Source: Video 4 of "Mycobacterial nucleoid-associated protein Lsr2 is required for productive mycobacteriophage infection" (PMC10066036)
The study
The authors use live-cell fluorescence microscopy to follow phages infecting Mycobacterium smegmatis, and test what the host nucleoid-associated protein Lsr2 does in infection, comparing wild-type cells with cells lacking the lsr2 gene and comparing different phages.

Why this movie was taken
It shows Δlsr2 cells given phage BPs; companion movies show wild-type cells with BPs and both strains with another phage, Fionnbharth. Cells sit in a CellASIC microfluidic chamber under flowing medium at 37 °C. Grey is phase contrast. Green is N-QTF, a probe supplied continuously that becomes fluorescent when built into the mycobacterial outer membrane, marking new cell wall synthesis. Red is SYTOX Orange, which stains the DNA of the added phage particles; single particles appear as distinct foci. Phages were given as a 1 h pulse at 10^7 p.f.u. per ml; when on the printed clock is not stated. Single merged panel, 121 frames, clock 00:00 to 24:00 (hours:minutes, about 12 min per frame). Scale bar 5 µm. The large round objects are not identified in the paper.

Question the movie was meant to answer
What happens to Δlsr2 cells over a day after exposure to phage BPs?

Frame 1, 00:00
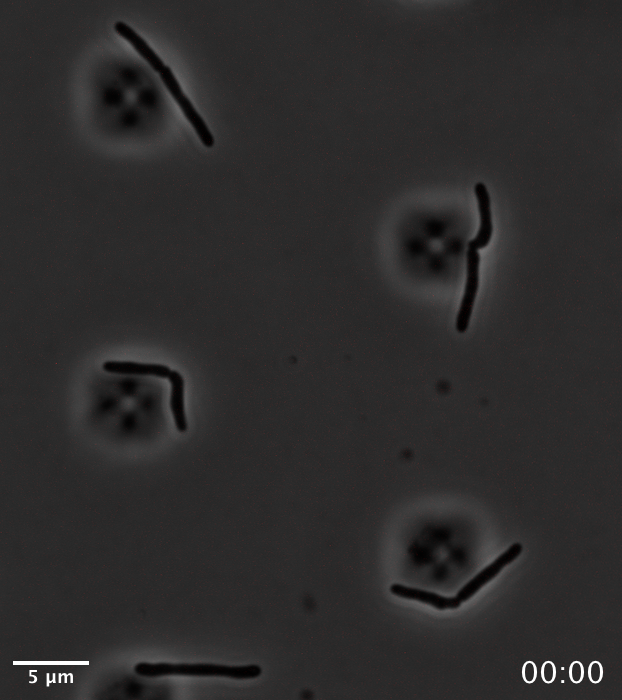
These are *Mycobacterium smegmatis* rods lacking Lsr2, a DNA-binding protein known from other work to coat AT-rich DNA and silence foreign genes. Mycobacteria elongate by inserting new wall near their poles rather than along their sides. The mycolic-acid-rich outer membrane is built there too, so N-QTF should light up at poles and new septa once cells incorporate it. A phage such as BPs must bind this envelope, inject its DNA, replicate, and finally break through the wall to release progeny. Without Lsr2, phage genes might escape silencing and infection go faster. Equally, the phage might depend on Lsr2 and fare worse, so survival, growth and lysis over the day are the readout.

At the start, the five rods or rod pairs in view look intact: all are evenly phase-dark, as expected of dense, unlysed cytoplasm. Several bend sharply or step sideways near the middle, which fits sister cells still joined after division, as mycobacterial sisters often snap into a V. Each half is about 4–5 µm long. No N-QTF signal is visible, so the probe has probably not yet been incorporated, though a single frame cannot show whether the cells are growing. No distinct SYTOX Orange focus marks a phage particle on any cell, so this is effectively the pre-infection baseline.

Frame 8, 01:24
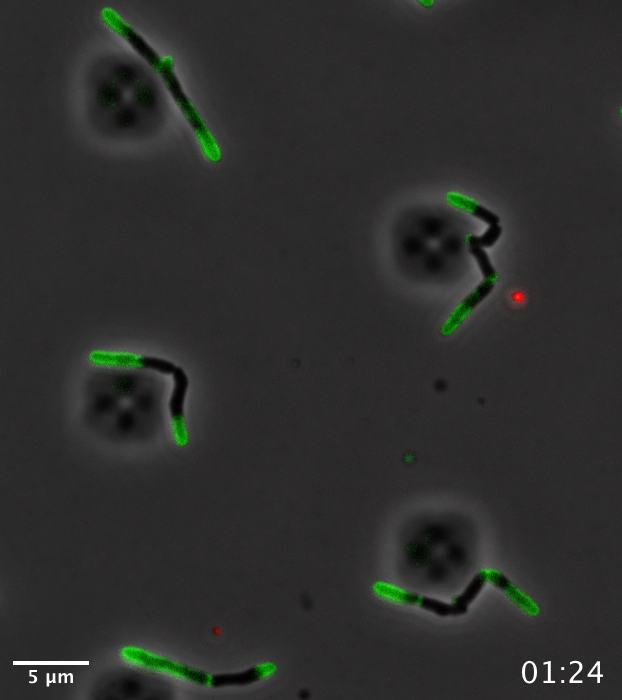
The Δlsr2 cells are growing and dividing, with no lysis: all stay phase-dark, and most pairs lengthen by roughly a quarter to a third, mainly at their outer tips. Those tips were already advancing before any N-QTF showed, so the dark start probably reflects late probe delivery or detection rather than arrested growth. By 00:48 N-QTF caps the outer poles, while the junctions of the earlier V pairs stay mostly dark, fitting mycobacterial growth that favours the old pole. Some caps are longer than the extension measured, so labelled mycolates may also spread within the fluid outer membrane.

Several rods now kink at new sites, one by 00:24 and others by 00:48, often with N-QTF at the bend. Sisters are probably snapping apart at a finished septum.

Two clear SYTOX Orange foci appear by 00:48 and stay fixed beside cells, probably stuck to the chamber; the brighter may be a clump. None is clearly on a cell, and two isolated foci are too few to show that the phage pulse has begun. They could be stray particles or stained debris, so infection is unproven.

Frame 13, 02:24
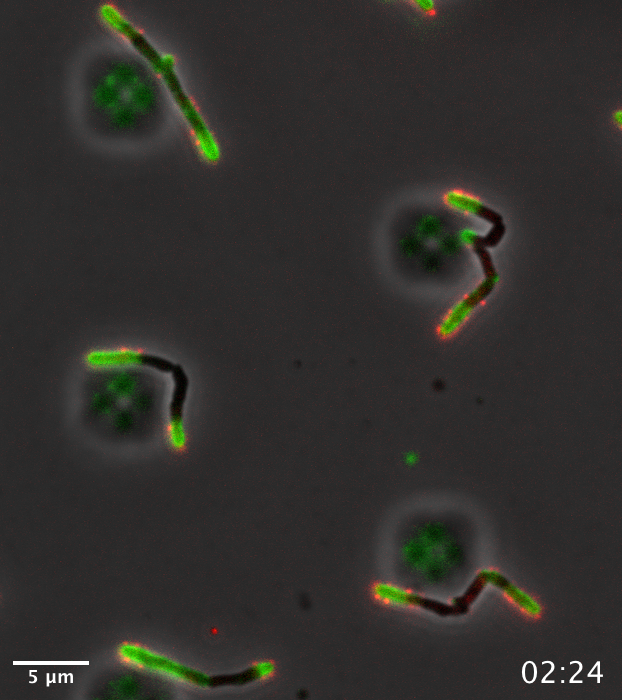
BPs phages now adsorb to the Δlsr2 cells: between 01:24 and 01:36 SYTOX Orange foci rise from a handful to about 60 along the rods, so the 1 h pulse has probably reached them. Phages crowd the outer poles and flanks carrying N-QTF, at roughly ten times the density on old wall, and the joined elbows bind few. BPs needs trehalose polyphleates, glycolipids of the outer surface, to infect *M. smegmatis* (PMC10465359); such a receptor or co-receptor may be richer or more exposed in newly made envelope.

The number of distinct foci on the cells stays about level through 02:24, so attached phages neither accumulate strongly nor visibly empty during the pulse. Meanwhile the brighter of the two chamber-stuck foci leaves by 02:00. A faint SYTOX Orange haze inside several rods could be injected DNA or dye entry; neither is proven.

N-QTF dims in all cells at 01:36 and recovers within about half an hour, too synchronously for wall loss, so a medium switch probably interrupted the probe. Elongation has nearly stalled, with tips advancing only about 0.2–0.4 µm. Infection or the changed medium could cause this. All rods remain phase-dark, so none has lysed.

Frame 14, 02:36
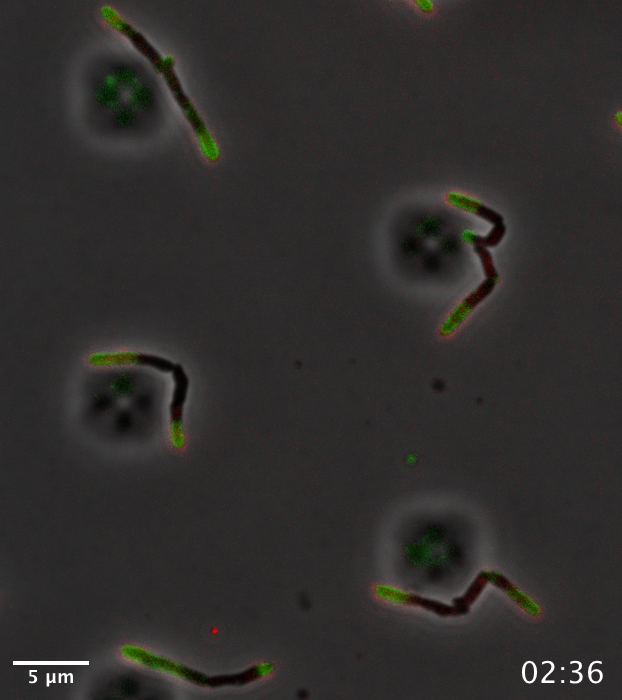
The phage pulse has probably just ended. Distinct SYTOX Orange foci vanish from nearly all the Δlsr2 rods within 12 minutes, leaving a faint rim, strongest around the poles. About an hour has passed since the foci appeared in numbers, matching the 1 h pulse. N-QTF dims in every cell too, and in the round objects and a loose speck, repeating the dip at 01:36 and again pointing to a medium switch rather than wall loss.

Fresh medium probably carried off loosely held phages, or drew dye out of BPs capsids. DNA injection would also empty foci, but should be staggered between particles, so this loss does not show successful infection. Weak binding is plausible, since BPs adsorbs relatively poorly to *M. smegmatis* (PMC10465359), and in the companion movie of the same strain Fionnbharth foci stay on the cells through the equivalent switch. The focus stuck to the chamber beside the lowest rod also persists, arguing against a simple loss of SYTOX Orange detection.

The diffuse SYTOX Orange haze remains inside several rods and is uneven between cells, so dye entry or injected DNA both remain possible. Tips have not measurably advanced, and all rods stay phase-dark and unlysed.

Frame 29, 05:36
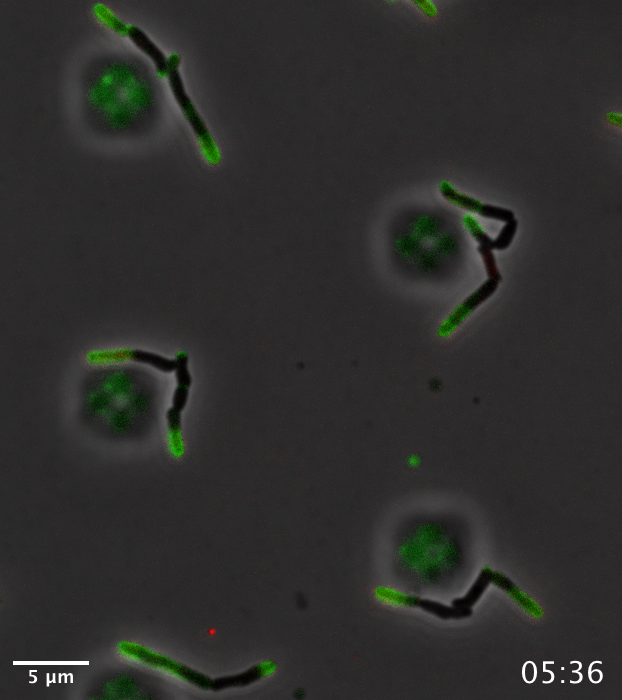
Most Δlsr2 cells survive the first four hours after BPs arrival, and some resume growth after a near-standstill. Tips barely move until about 04:00. Growth then returns unevenly: some poles gain about 0.5–1 µm, while others, even on the same chain, hardly advance. Three hours is roughly one doubling time for healthy *M. smegmatis*, so growth is still well below the pre-phage pace. Partial recovery argues against uniform lethal infection, but slow infection or lingering stress from the pulse remain possible.

Division also continues. New kinks and offsets appear at several sites from about 04:36, and two joined elbows gain N-QTF, probably as separated sisters begin wall synthesis at their new poles.

The SYTOX Orange haze fades from most rods, fitting dye washout, but persists in one short segment and one arm whose tip has stalled. Injected DNA or a leaky envelope could explain this. All rods stay phase-dark, so no cell has lysed.

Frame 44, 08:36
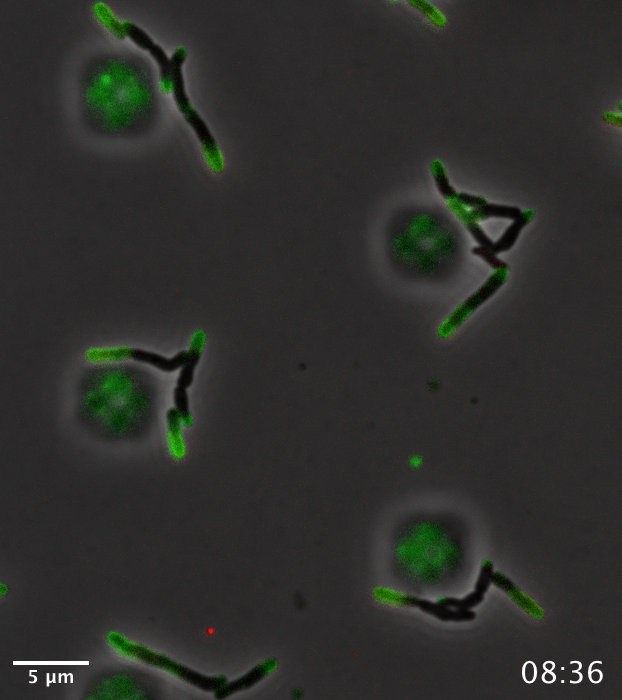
Growth in the Δlsr2 population now splits between active and arrested cells. The clearest new extension comes from poles made by recent division: one elbow sprouts an N-QTF-capped pole that advances about 1.5–2 µm, and others gain roughly 0.5–1 µm. This supports the earlier reading that separated sisters are starting wall synthesis at their new poles.

Several end cells of the chains instead stay stalled at their outer tips, so their bright N-QTF is probably retained older label. Many of these outer regions carried the most BPs, so infection could be holding them while lightly loaded neighbours grow. The match is imperfect: one outer pole advances about 1.5 µm, and others about 0.5–1 µm.

Division continues, with new N-QTF-marked bends or offsets in several chains. The short segment with SYTOX Orange haze pivots, probably pushed by growing neighbours, but does not clearly lengthen, fitting infection or injury. All cells remain phase-dark, so about seven hours after BPs arrived there is still no visible lysis.

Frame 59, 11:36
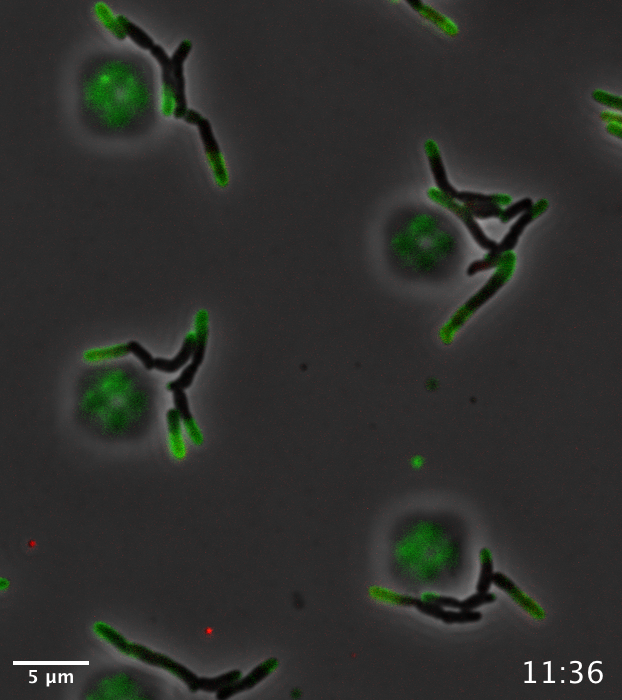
Most Δlsr2 cells keep growing and dividing about ten hours after BPs arrived, with growth concentrated at poles exposed by recent divisions. Several of these N-QTF-capped poles advance about 1–1.6 µm, while at least four outer poles barely move. New kinks open in several chains, one between 10:00 and 10:36, as sisters probably snap apart at finished septa.

The earlier split into active and arrested cells needs refining: one long rod beside the hazy short segment hardly advances at its outer pole but gains about 1 µm at its inner one. A stalled pole therefore need not mean a dead cell. BPs crowded many outer poles and may have damaged their growth machinery, though polarity changes or stress could also explain this.

The short segment with SYTOX Orange haze swings outward without clearly lengthening, still fitting infection or injury. No cell turns phase-pale or breaks. Mycobacteriophage lytic cycles usually take a few hours, so widespread productive infection now looks unlikely, although abortive, delayed or non-lytic infection remains possible.

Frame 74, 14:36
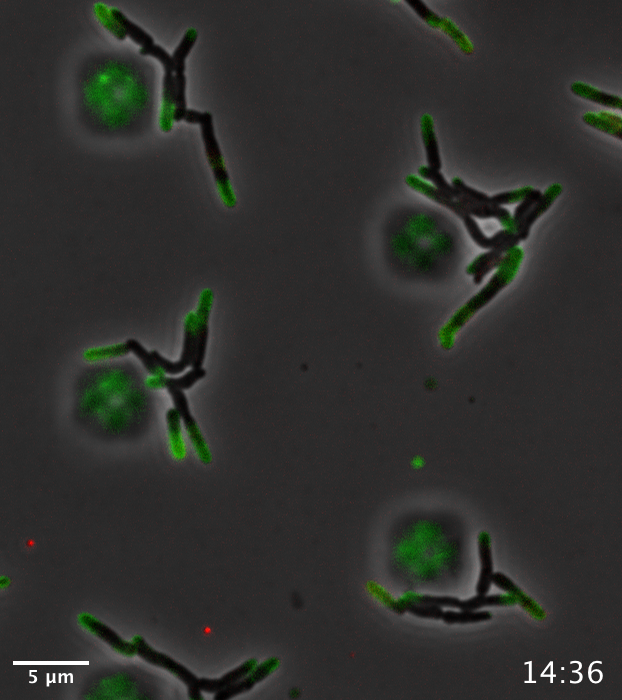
The Δlsr2 population continues to outgrow the BPs exposure, about 13 hours after the phages arrived. Several N-QTF-capped poles advance about 1–1.8 µm, including one in the left-hand chain that sprouts from a division elbow, and another inner pole extends as its N-QTF cap appears. New offsets open in at least two chains, so septation and sister separation continue.

At least four end cells hardly lengthen at their outer tips and keep bright N-QTF, supporting retained label rather than active synthesis. Yet one outer pole that carried BPs gains about 1.5 µm, leaving patchier label behind its bright tip, so phage adsorption did not irreversibly stop growth there. Arrest is also reaching new poles: the division-born pole beside the round object in the uppermost left-hand chain, which had been advancing about 0.5 µm per hour, falls below half that after about 13:36.

The short segment with SYTOX Orange haze still does not clearly lengthen, while a neighbour extends an N-QTF-marked pole beside it. No cell turns pale or breaks, so none has visibly released phage. Missing SYTOX Orange foci say little here, because progeny made from unstained DNA would escape detection. Failed DNA entry, a block after entry, or slow infection could all explain the survival; the movie cannot separate them.

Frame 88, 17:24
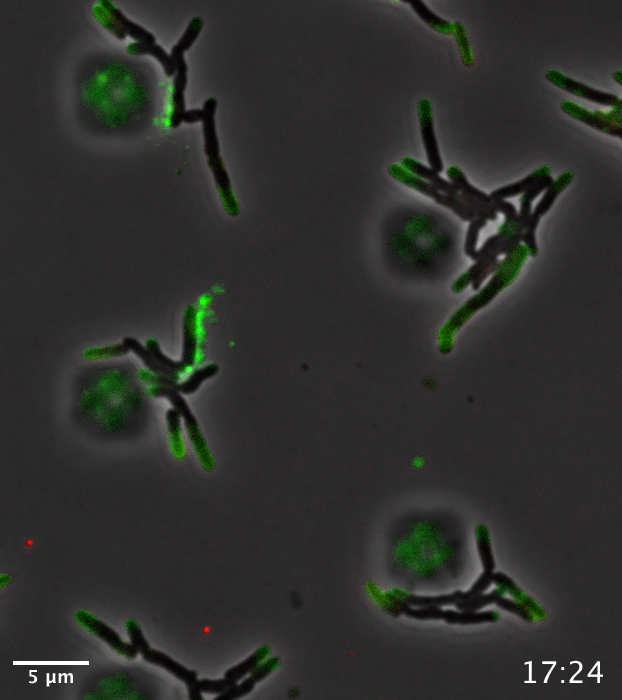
The first Δlsr2 cells now lyse, about 15 hours after BPs arrived, amid a population that keeps growing. In the uppermost left-hand chain, one cell beside the round object bursts between 16:36 and 16:48. By 17:24 a cell in the chain below does the same. Each loses its dark cytoplasm and becomes a beaded trail of very bright N-QTF with loose specks, probably collapsed outer-membrane fragments, perhaps also exposed to more probe-activating enzyme.

Both victims had been among the fastest growers: their division-born poles advanced about 0.5 µm per hour until roughly 13:30 to 14:30, then slowed to about 0.1 µm per hour for some three hours before bursting. Growth arrest followed by lysis after a few hours fits a phage cycle that took hold late, rather than infection begun at the pulse, although spontaneous death is possible. BPs is temperate in other work (PMC4557955), so prophage induction could also explain the delay.

Adjacent cells remain phase-dark. Elsewhere several poles gain about 1 µm, a new N-QTF-capped pole sprouts at an elbow in the lowest chain, and the top rod kinks at a probable septum. Lysis therefore remains rare and late.

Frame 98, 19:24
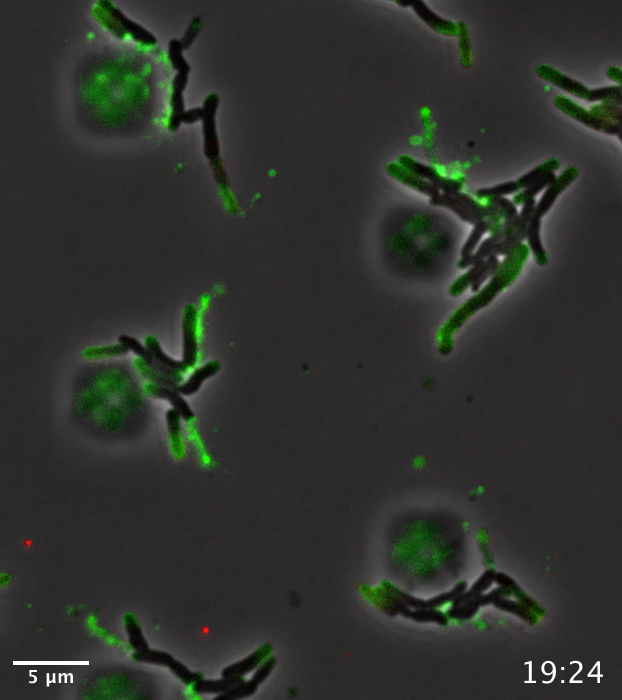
Lysis is now spreading through the Δlsr2 population: at least eight more cells burst in two hours, after only two in the previous three. By 18:00 three cells in the lowest and large right-hand chains had gone, and by 19:24 most chains have lost at least one. The upright cell of the large cluster is dark and intact at 19:12 but by 19:24 is only N-QTF-bright beads. In one left-hand cell, specks spill out before its remnant brightens 12 minutes later, so N-QTF probably gains access to collapsed envelope and enzymes after rupture.

Pole growth again slows well before death: five cells that rupture now had fallen below half their fastest rate about 2.5–4 hours earlier, as cells taken over by a lytic phage might. Four of them slowed before the first burst in view at 16:48. Their infections, if that is the cause, therefore did not start from that burst; progeny arriving from upstream, long-delayed infections or prophage induction fit better. No SYTOX Orange foci track the spread, as expected if progeny are unstained. Some neighbours stay dark, and a few poles still gain about 0.7 µm. My earlier view that productive infection was unlikely to become widespread now looks wrong.

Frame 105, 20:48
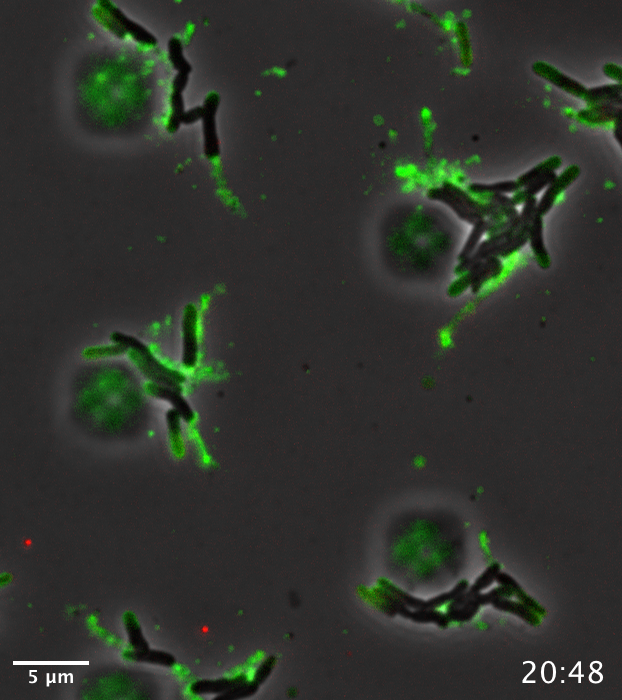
Lysis accelerates through the Δlsr2 population: at least nine more cells burst in under an hour and a half. The long, thick cell below the large cluster is dark and intact at 19:24 but by 19:36 is a ragged N-QTF-bright trail, so wall failure completes within 12 minutes. Both end cells of the upper left-hand chain also go by 19:36. Of two cells lying side by side in the large cluster, one bursts by 19:48 and the other by 20:00. By 20:48 the right-edge, top, left-hand and lowest chains have all lost further cells.

Near-simultaneous loss of neighbours fits shared infection timing, perhaps from one earlier burst or an inherited prophage; the movie cannot distinguish these. Many intact cells hardly lengthen now, so hidden infection or stress may already be limiting growth.

The lower right-hand chain shows no new burst, and its faintly SYTOX Orange-hazed ends persist. Haze alone therefore does not mark imminent lysis, though one arm with haze did burst.

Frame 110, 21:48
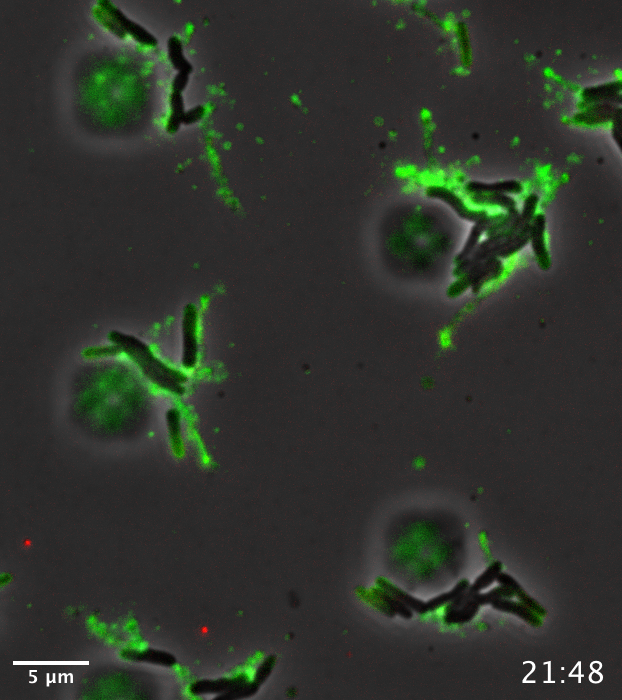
Lysis continues at a high rate: about eight more Δlsr2 cells burst in an hour, from a shrinking pool of intact cells. The outer arm of the upper left-hand chain is lost by 21:00. Two neighbouring poles of the large cluster burst in succession, by 21:00 and 21:12, and a cell inside it follows by 21:24. By 21:48 the left-hand and lowest chains each lose another.

Most victims lie beside earlier remnants, as expected if released phages infect neighbours first. Siblings sharing infection timing or a prophage would cluster the same way, and debris is now almost everywhere.

The lower right-hand chain, spared last time, loses a middle cell by 21:12 while its faintly SYTOX Orange-hazed ends stay intact, further weakening haze as a sign of productive infection. Survivors show no clear elongation, so losses now outpace growth. Bright N-QTF along their flanks is probably adhering debris rather than new wall.

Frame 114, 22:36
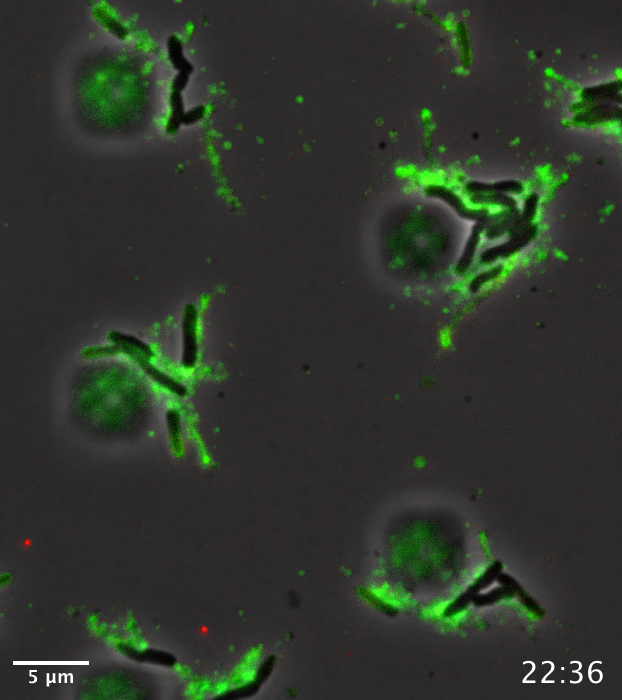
The Δlsr2 population is collapsing faster: at least ten more cells burst in 48 minutes. In the lower right-hand chain, a thick middle cell goes by 22:00. One of two paired end cells and the cell linking it to the middle follow by 22:12, and two more by 22:24. The large cluster then loses a flank cell by 22:24 and several lower cells by 22:36, each leaving N-QTF-bright debris.

These 12-minute gaps are far shorter than a usual mycobacteriophage cycle of a few hours, so one burst probably did not infect the next victim. The neighbours more likely shared infections started by earlier bursts, or a common prophage; damage from masses of adsorbing phage is another possibility.

Survival is patchy. The SYTOX Orange-hazed left end cell outlasts its adjacent partner, and the zigzag group beside an old remnant in the upper left stays dark. Yet survivors show no clear elongation, so they could be infected but not yet lysed, or resistant or lysogenic; the frames cannot tell.

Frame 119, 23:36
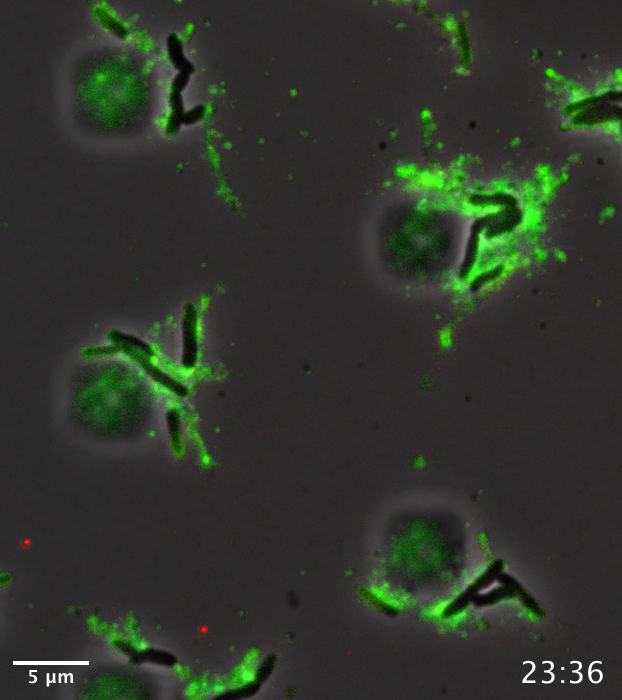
Lysis of the Δlsr2 cells continues but slows to about five bursts in this hour, from a pool already thinned by the earlier wave. The losses are confined to the large cluster and the right-edge group. In the cluster, the long arm against the round object bursts by 22:48, the upper right flank cell by 23:00, a lower right cell by 23:24 and the top cell by 23:36. A right-edge cell also goes by 22:48.

These staggered bursts, with neighbours sometimes surviving for tens of minutes, fit infections begun at different times or cells maturing at different rates. As neighbours collapse, the hooked centre of the cluster, probably more than one cell lying together, comes into sharper focus, released from crowding.

The other chains lose no cell, and the SYTOX Orange-hazed left end cell persists. These survivors still show no measurable elongation. Immune lysogens or resistant cells would be expected to grow, so many may be infected but unlysed, stressed by debris-rich surroundings, or dead with an intact wall; phase contrast alone cannot tell.

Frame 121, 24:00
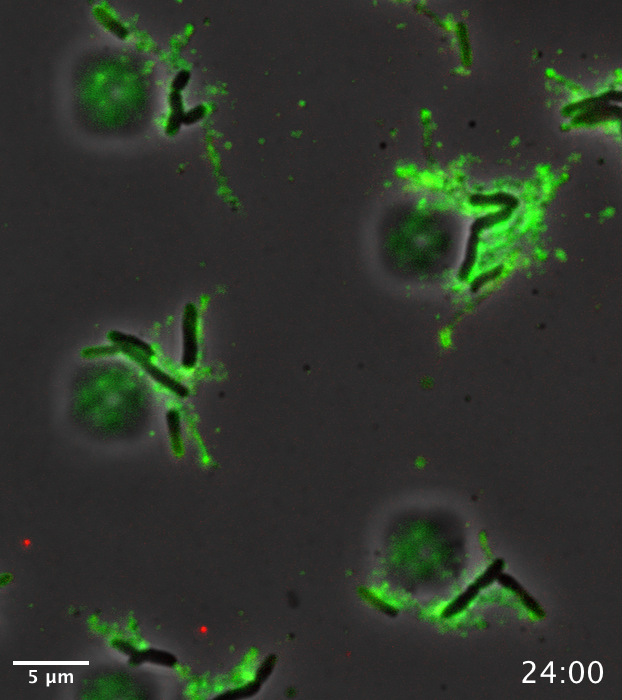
Lysis of the Δlsr2 cells continues to the end of the movie: three more burst, all between 23:48 and 24:00. The upper left zigzag group, spared until now, loses its top cell; the lower right chain loses the short cell between its two arms; and the large cluster loses a thick inner cell. Each leaves N-QTF-bright debris. That last loss uncovers a slimmer bent chain in the cluster's hooked centre.

The zigzag and lower right losses show that long-lasting, non-growing cells can still lyse, making late infection more likely than resistance for some survivors. The remaining dark cells, including the SYTOX Orange-hazed one, do not measurably elongate.

Over the day, BPs adsorbed well during the pulse, yet lysis began only about 15 hours later and then spread. Lacking Lsr2 therefore does not prevent eventual collapse. Nor does it account for most of the delay: in the wild-type companion, given BPs the same way, the first burst in view comes at about 13:36, some three hours sooner but still about 12 hours after the phages. Few first infections probably succeeded in either strain. The extra wait could reflect slower replication without Lsr2 or chance between small samples.

